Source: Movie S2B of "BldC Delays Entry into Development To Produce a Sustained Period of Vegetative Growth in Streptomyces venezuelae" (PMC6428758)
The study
The authors delete bldC, which encodes a small DNA-binding protein related to MerR-family transcription factors, in the filamentous, spore-forming bacterium S. venezuelae. They combine microscopy with ChIP-seq and RNA-seq to ask what BldC does in the life cycle.

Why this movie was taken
It shows the bldC deletion mutant growing in liquid MYM medium in a microfluidic system. The strain carries FtsZ-YPet, a fluorescent fusion of the cell-division protein FtsZ expressed from the native ftsZ promoter (yellow). In Streptomyces, scattered single FtsZ rings mark vegetative cross-walls, and ladders of regularly spaced rings mark sporulation septa. Only the YFP channel is shown, as a single panel; a companion movie shows DIC, and other movies show the wild type and the complemented mutant. Images were taken every 30 min (100 ms exposure). The printed clock (hours:minutes after the first image) runs from 01:00 to 23:00 in the usable frames. No scale bar is shown.

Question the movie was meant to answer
In the absence of BldC, how do growth, FtsZ-YPet signal and the arrangement of FtsZ rings change over time?

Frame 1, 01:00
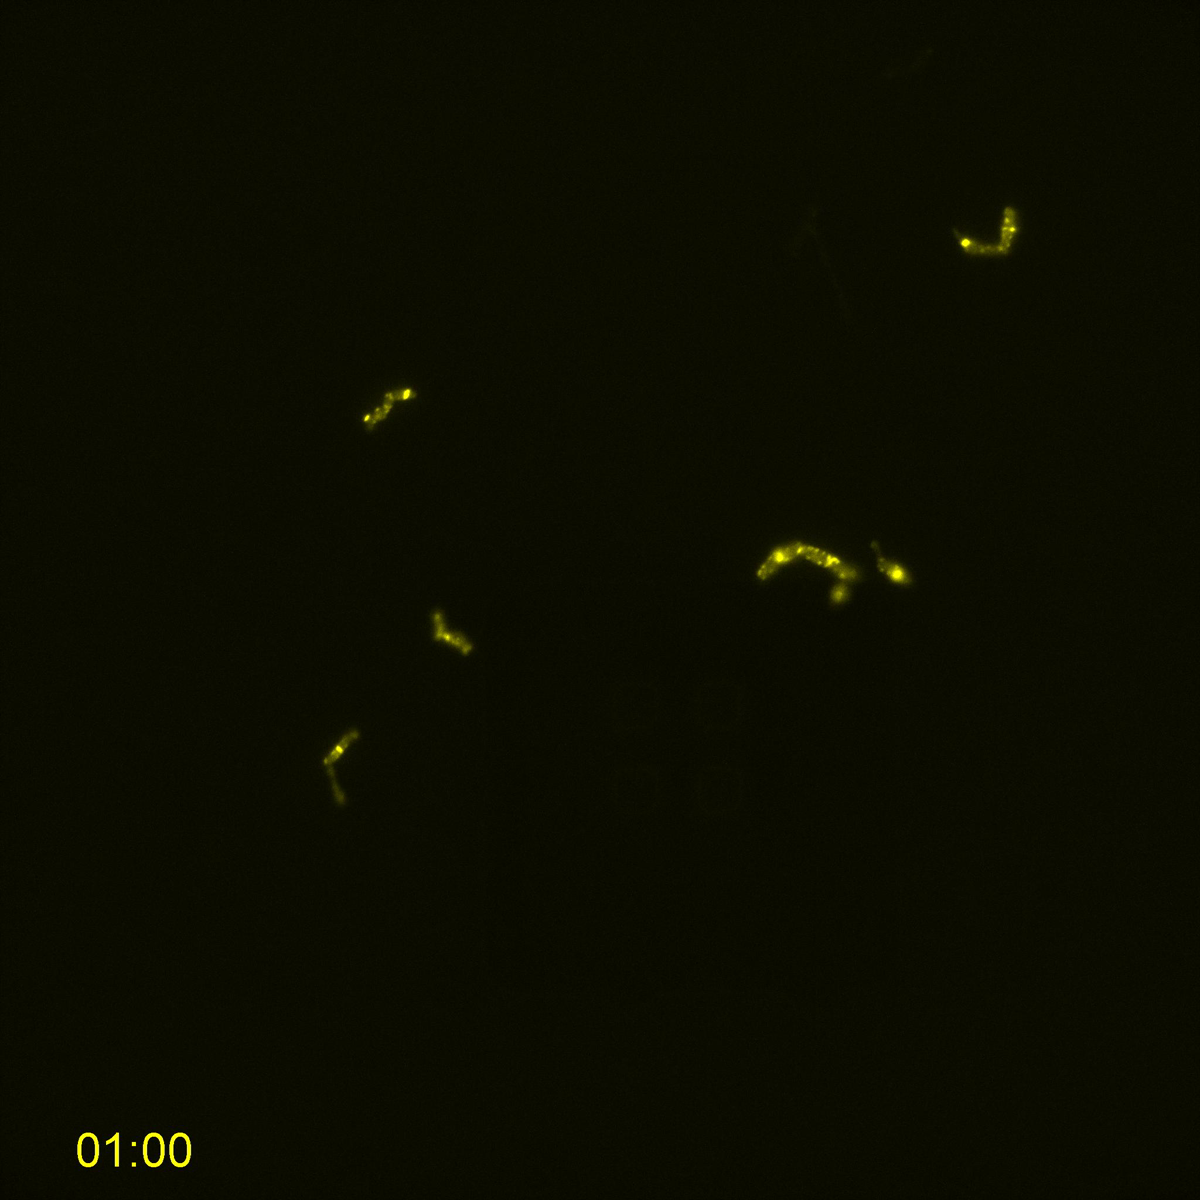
Streptomyces venezuelae grows as a branching mycelium. Its hyphae extend at their tips, where, from other work, DivIVA-based complexes direct new wall synthesis. FtsZ, a tubulin-like GTPase, has two jobs in this life cycle. In vegetative hyphae it forms occasional single rings that build cross-walls, which divide the filament into compartments without separating them. In sporulation, FtsZ levels rise and ladders of rings cut a hypha into prespores. Bld regulators control when growth gives way to development, and from other work BldC acts as a repressor that sustains vegetative growth [PMC5859096]. Here bldC is deleted, so the movie tests whether losing this protein changes when, where and how regularly FtsZ assembles. FtsZ-YPet, made from the native promoter, reports both FtsZ abundance and its arrangement.

The mutant is at the start of outgrowth: about half a dozen short, isolated, often bent cells, with no branched mycelium yet. In the companion DIC movie they are straight rods joined end to end at angles, with no round spore, so they are more likely short hyphal fragments than germinated spores. Two more fragments near the top, obvious in DIC, are almost dark in this channel. Elsewhere FtsZ-YPet sits in irregular puncta and a few brighter spots over a diffuse pool. Some bright spots may be early cross-wall rings, but no cell carries a convincing, evenly spaced sporulation ladder.

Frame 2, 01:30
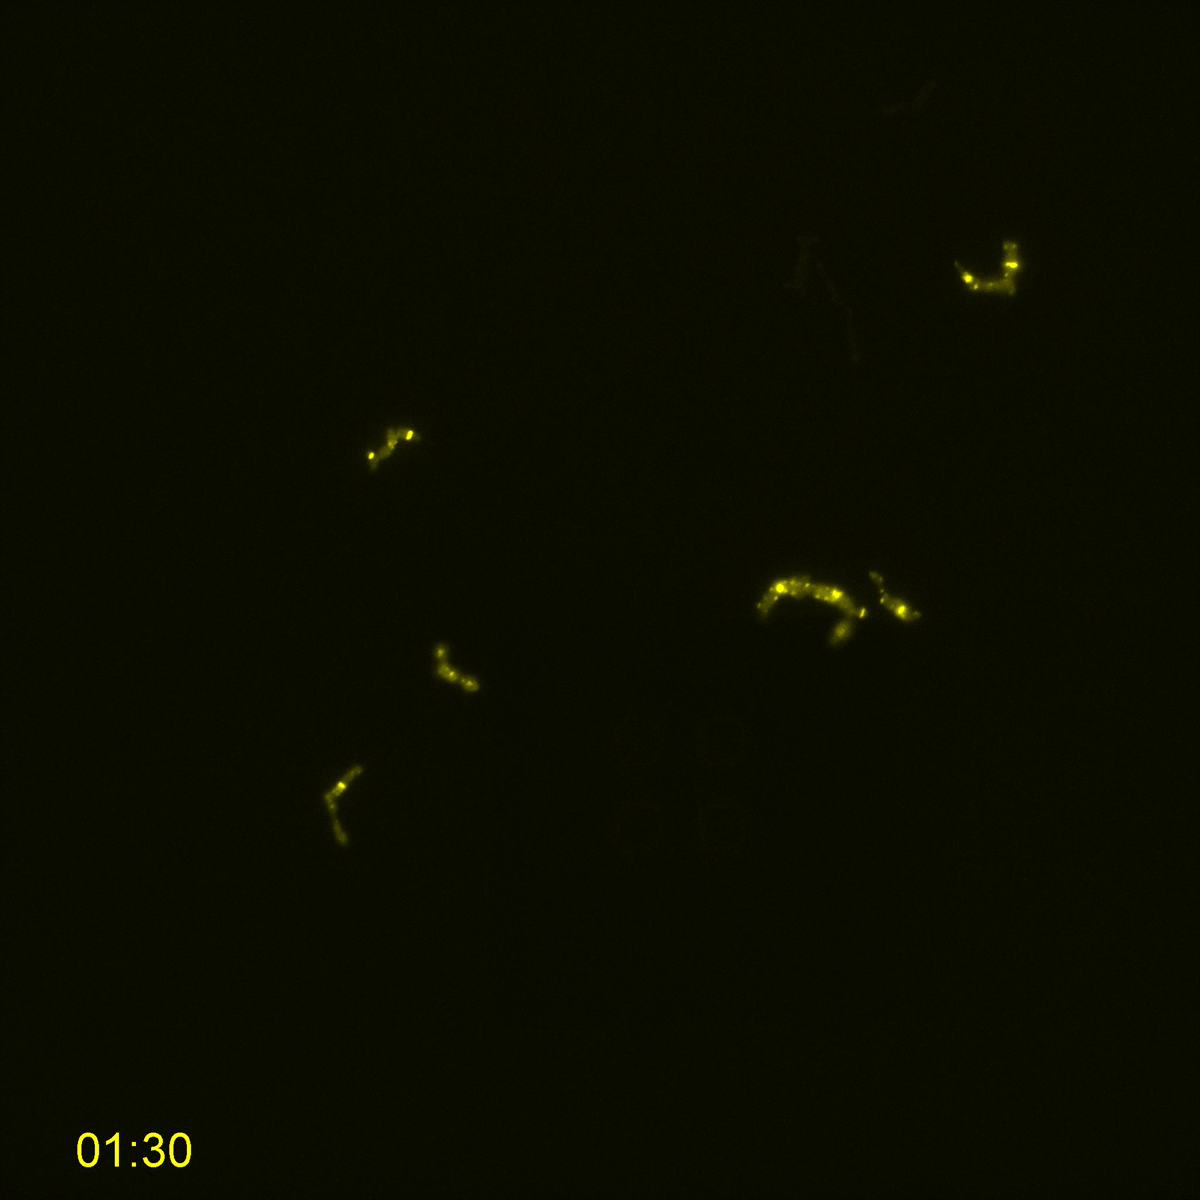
FtsZ is condensing from scattered puncta into single transverse bands, as expected when vegetative cross-wall rings assemble. In the bent cell nearest the top, a bright bar now spans the upright arm where there were only small puncta half an hour ago. The long curved cell has gained a short bar near one end. Elsewhere, bands already present persist: the small kinked cell keeps its two, now sharper against a dimmer cell body, and the V-shaped cell keeps its one. This supports the earlier guess that some bright spots were early rings. Probably short FtsZ filaments and free subunits are being gathered into rings, so rearrangement rather than a surge in FtsZ synthesis could explain the change.

Growth is slight: the cell with the swollen body now shows a little more signal at the end opposite its thin extension, perhaps a second outgrowth. The bands are isolated, with no ladder, so nothing here indicates sporulation septation.

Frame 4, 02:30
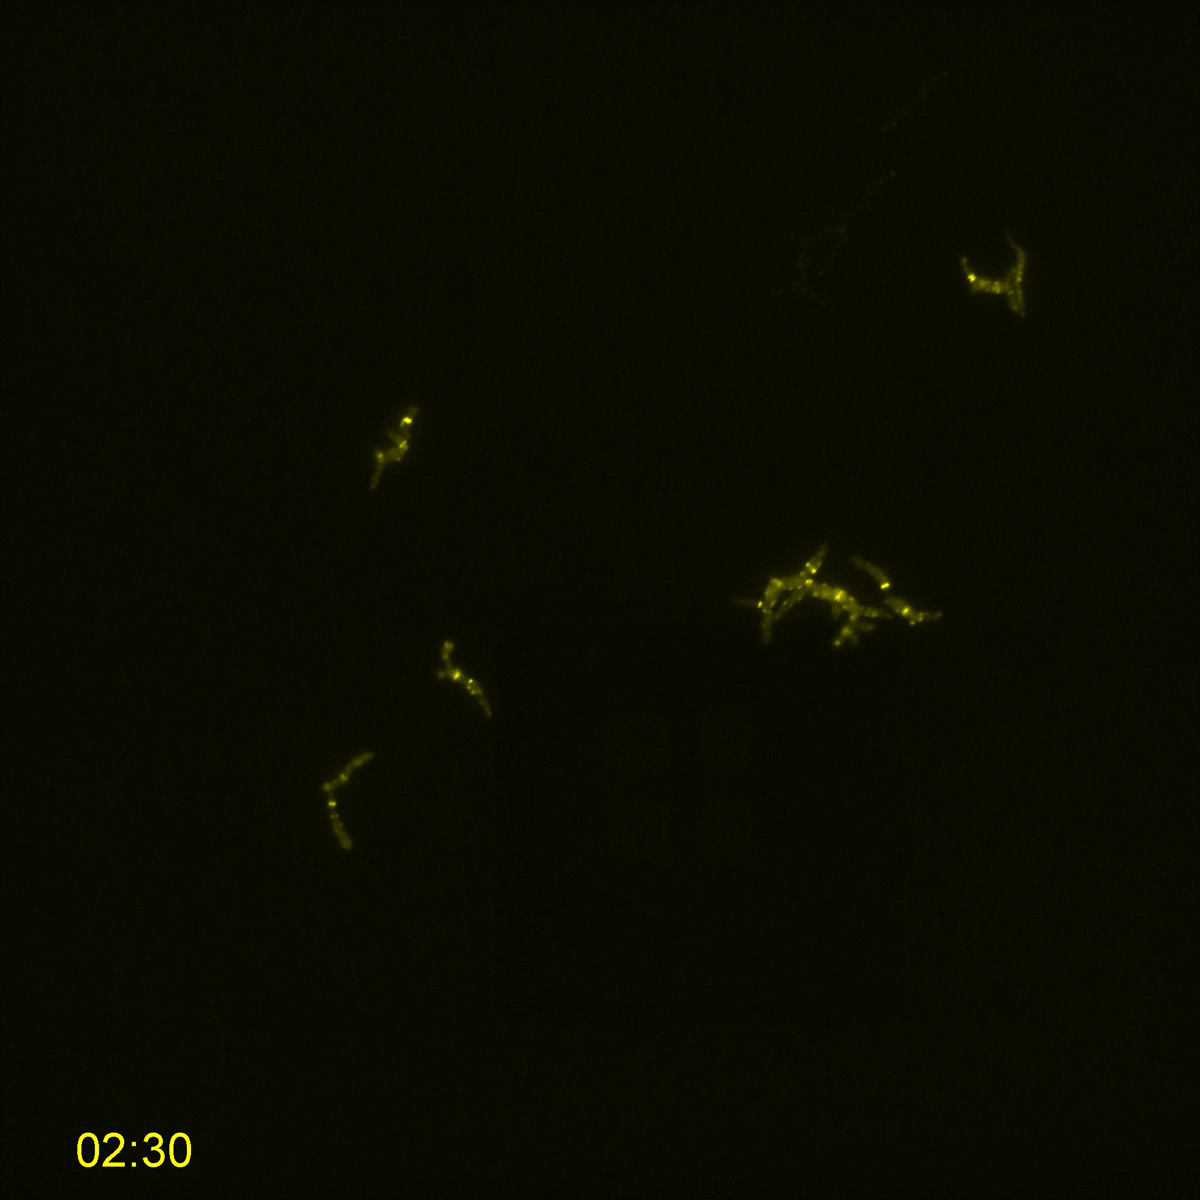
The hyphal fragments have moved into branching growth while their FtsZ rings turn over. The long curved hypha has put out several side branches, the cell nearest the top now tapers into a new thin tip, and the cell below the kinked one has lengthened at its lower end. New tips like these probably come from fresh DivIVA foci on the lateral wall, so polar growth and branching start without BldC.

The rings are transient. The bar across the top cell's upright arm brightened, then was gone by 02:30, as was the one near the end of the curved hypha. The V-shaped cell's first band faded while another appeared in its other arm, and a ring now sits in the thickened extension of the formerly swollen cell. Probably FtsZ leaves once a cross-wall closes and is reused elsewhere, though abandoned rings would look the same without a membrane or wall marker. The diffuse pool is dimmer, perhaps through dilution by growth or bleaching. The rings remain solitary, a vegetative pattern.

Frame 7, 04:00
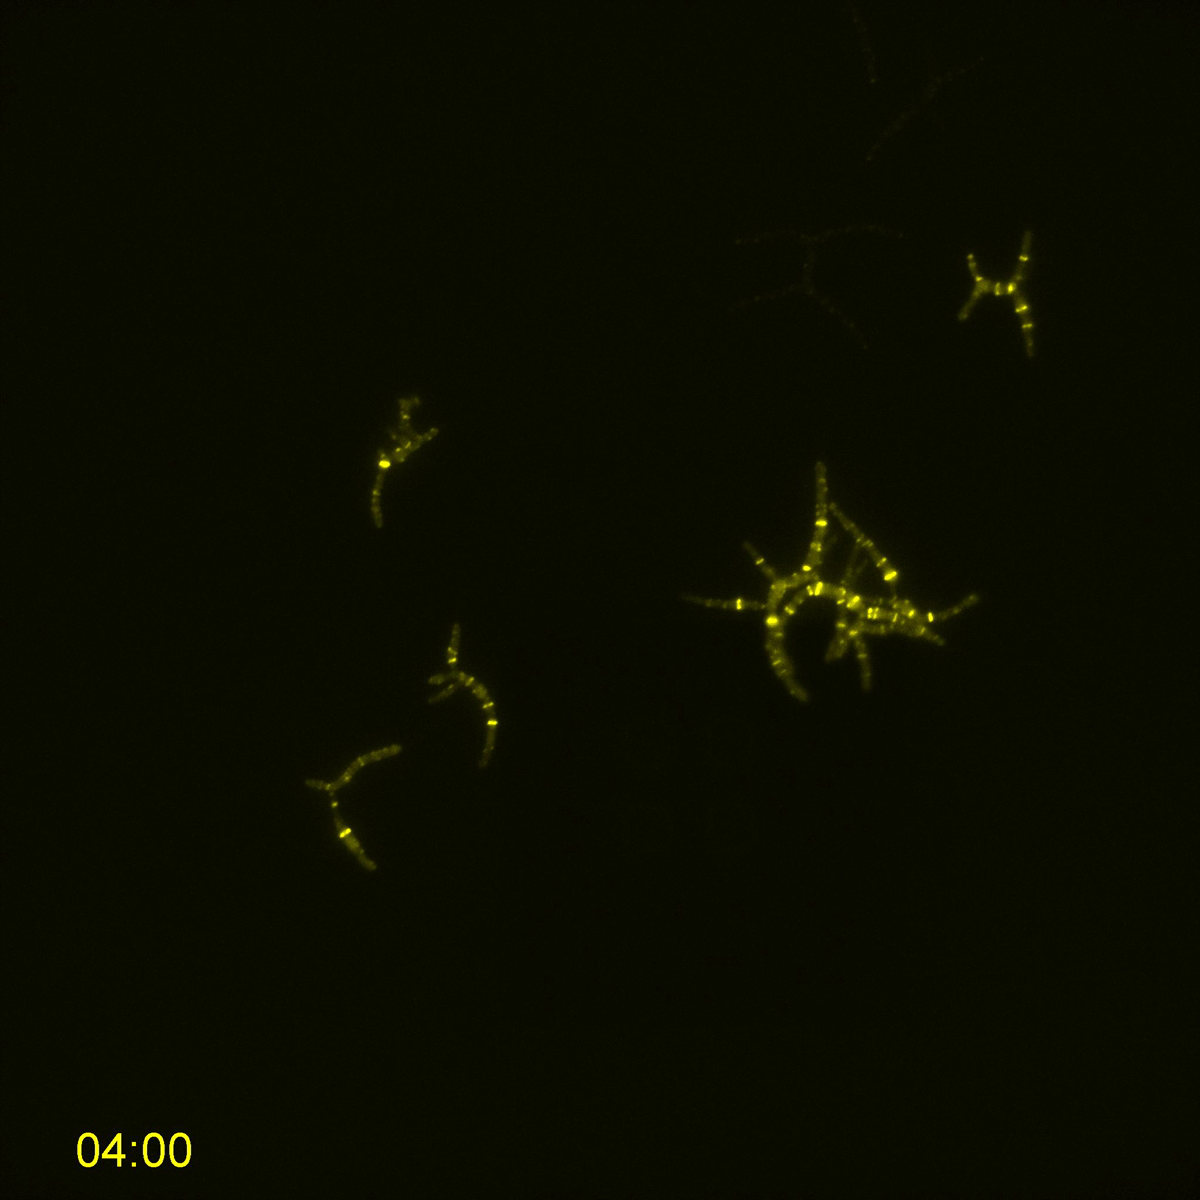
The mutant is now growing as a small branching mycelium and laying down many FtsZ rings behind its tips. The hyphae of the central colony lengthen outward, the cell nearest the top becomes four-armed, and the V-shaped cell sends a branch from its bend. On two outward-growing hyphae of the central colony, a ring visible at 03:30 stays almost in place while the tip moves on, which supports tip growth with the older wall fixed.

New rings appear in both older trunks and young branches, so FtsZ is probably being made fast enough to keep up with growth; reuse from dissolved rings alone is a less likely source. Ring lifetimes vary: the bright ring in the short hypha beside the long curved one persists at about the same spot from 02:30, so not all rings are as short-lived as I suggested.

Some rings now lie close together. Their spacing and brightness are uneven and the tips keep extending, so they are not mature sporulation ladders. They are unusual for vegetative growth, however: at this clock the wild type and the complemented strain, in their own movies, are faint filaments with hardly any bright rings. Ring assembly therefore seems to start early without BldC.

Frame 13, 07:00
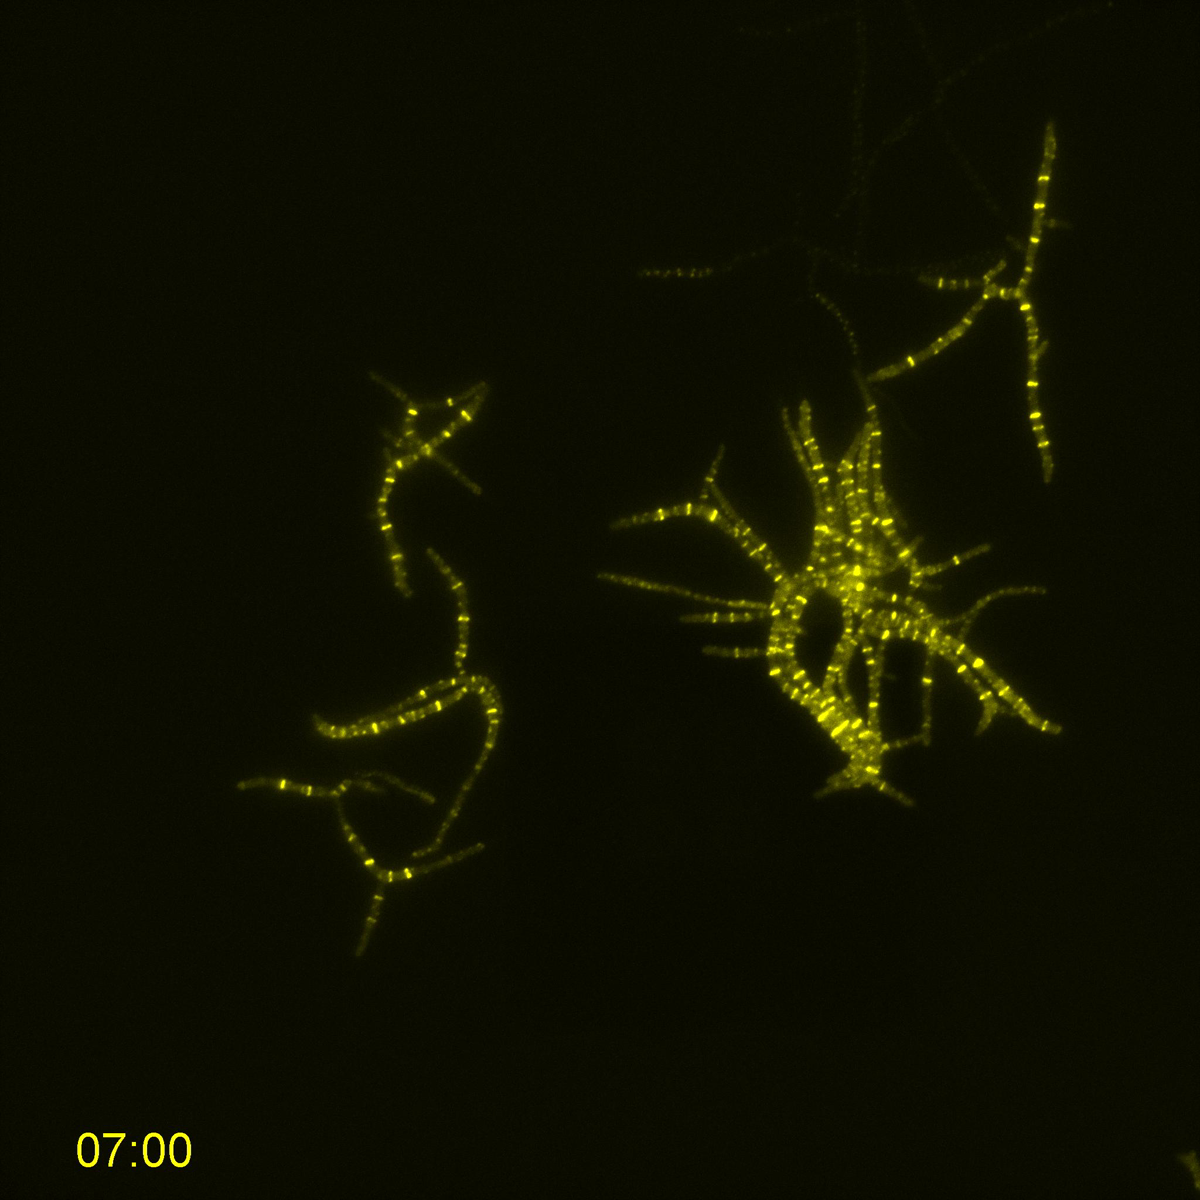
The mutant is making biomass and FtsZ rings together: hyphae lengthen by several ring intervals, new branches emerge, and older trunks fill with bands. In the cell nearest the top, three arms extend steadily while rings form behind their tips. Along single hyphae, rings are about twice as dense as in wild-type hyphae at the same clock, and conspicuously bright rings three to four times as dense, yet density reaches only about 60% of that in wild-type sporulation ladders. Brightness is uneven. This is neither sparse vegetative septation nor a typical ladder; FtsZ may be dividing hyphae early, without the usual pause in growth.

Not every tip keeps growing. The colony's tall upward hypha stops by 06:00, and its outermost left and right hyphae by 06:30; each becomes thinner and dimmer and loses its strong rings, and the upward and left ones shorten slightly. In DIC the upward and left hyphae become narrow and highly contrasted but keep continuous outlines, which fits turgor loss better than bursting. New branches nearby continue growth.

A very faint mycelium near the top also spreads, with a diffuse signal roughly a tenth of its neighbours'. DIC shows it healthy and in focus, so it really contains little fusion protein. Even so, one of its tips carries a short row of evenly spaced foci, as close together as wild-type ladder rings.

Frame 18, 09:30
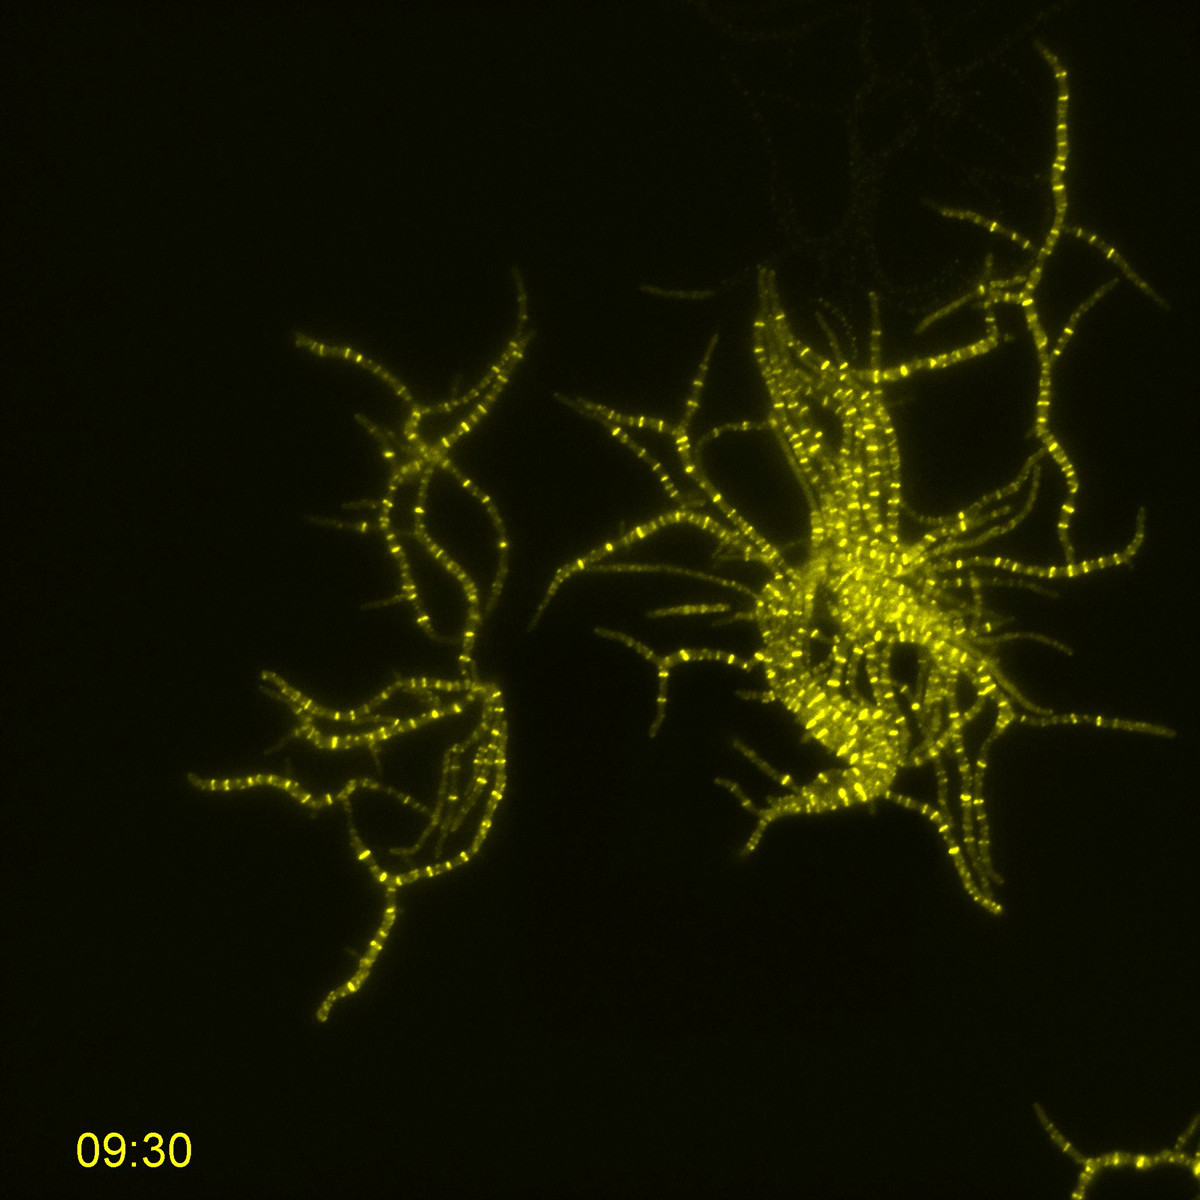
The mutant is expanding mainly by multiplying its growing tips, while FtsZ keeps forming rings throughout the new hyphae. In the cell nearest the top, the upward arm lengthens steadily and small buds on its flanks become long, ring-bearing branches. More branches probably mean more polar growth sites, so total biomass rises without each tip having to grow faster.

Neighbouring hyphae differ in fate. On the left flank of the central colony, one short branch brightens around 08:00, then dims and stops lengthening, while the one just below it extends and forks. In DIC the arrested branch becomes thin and highly contrasted, like the stalled hypha above it, so local loss of turgor is the likelier explanation. The colony interior probably pushes its outer hyphae outward as it fills.

Rings are now closely packed, especially in the thick trunks, where overlap exaggerates this. In separate hyphae their density is unchanged since 07:00, still about double that of wild-type vegetative hyphae. Some of these rings evidently complete division: in DIC, the left arm of the cell nearest the top is now a row of short, slightly barrel-shaped compartments with visible septa, while other tips of the same mycelium still grow. Septation and elongation are therefore running side by side, and rings can no longer be read as ordinary sparse cross-walls.

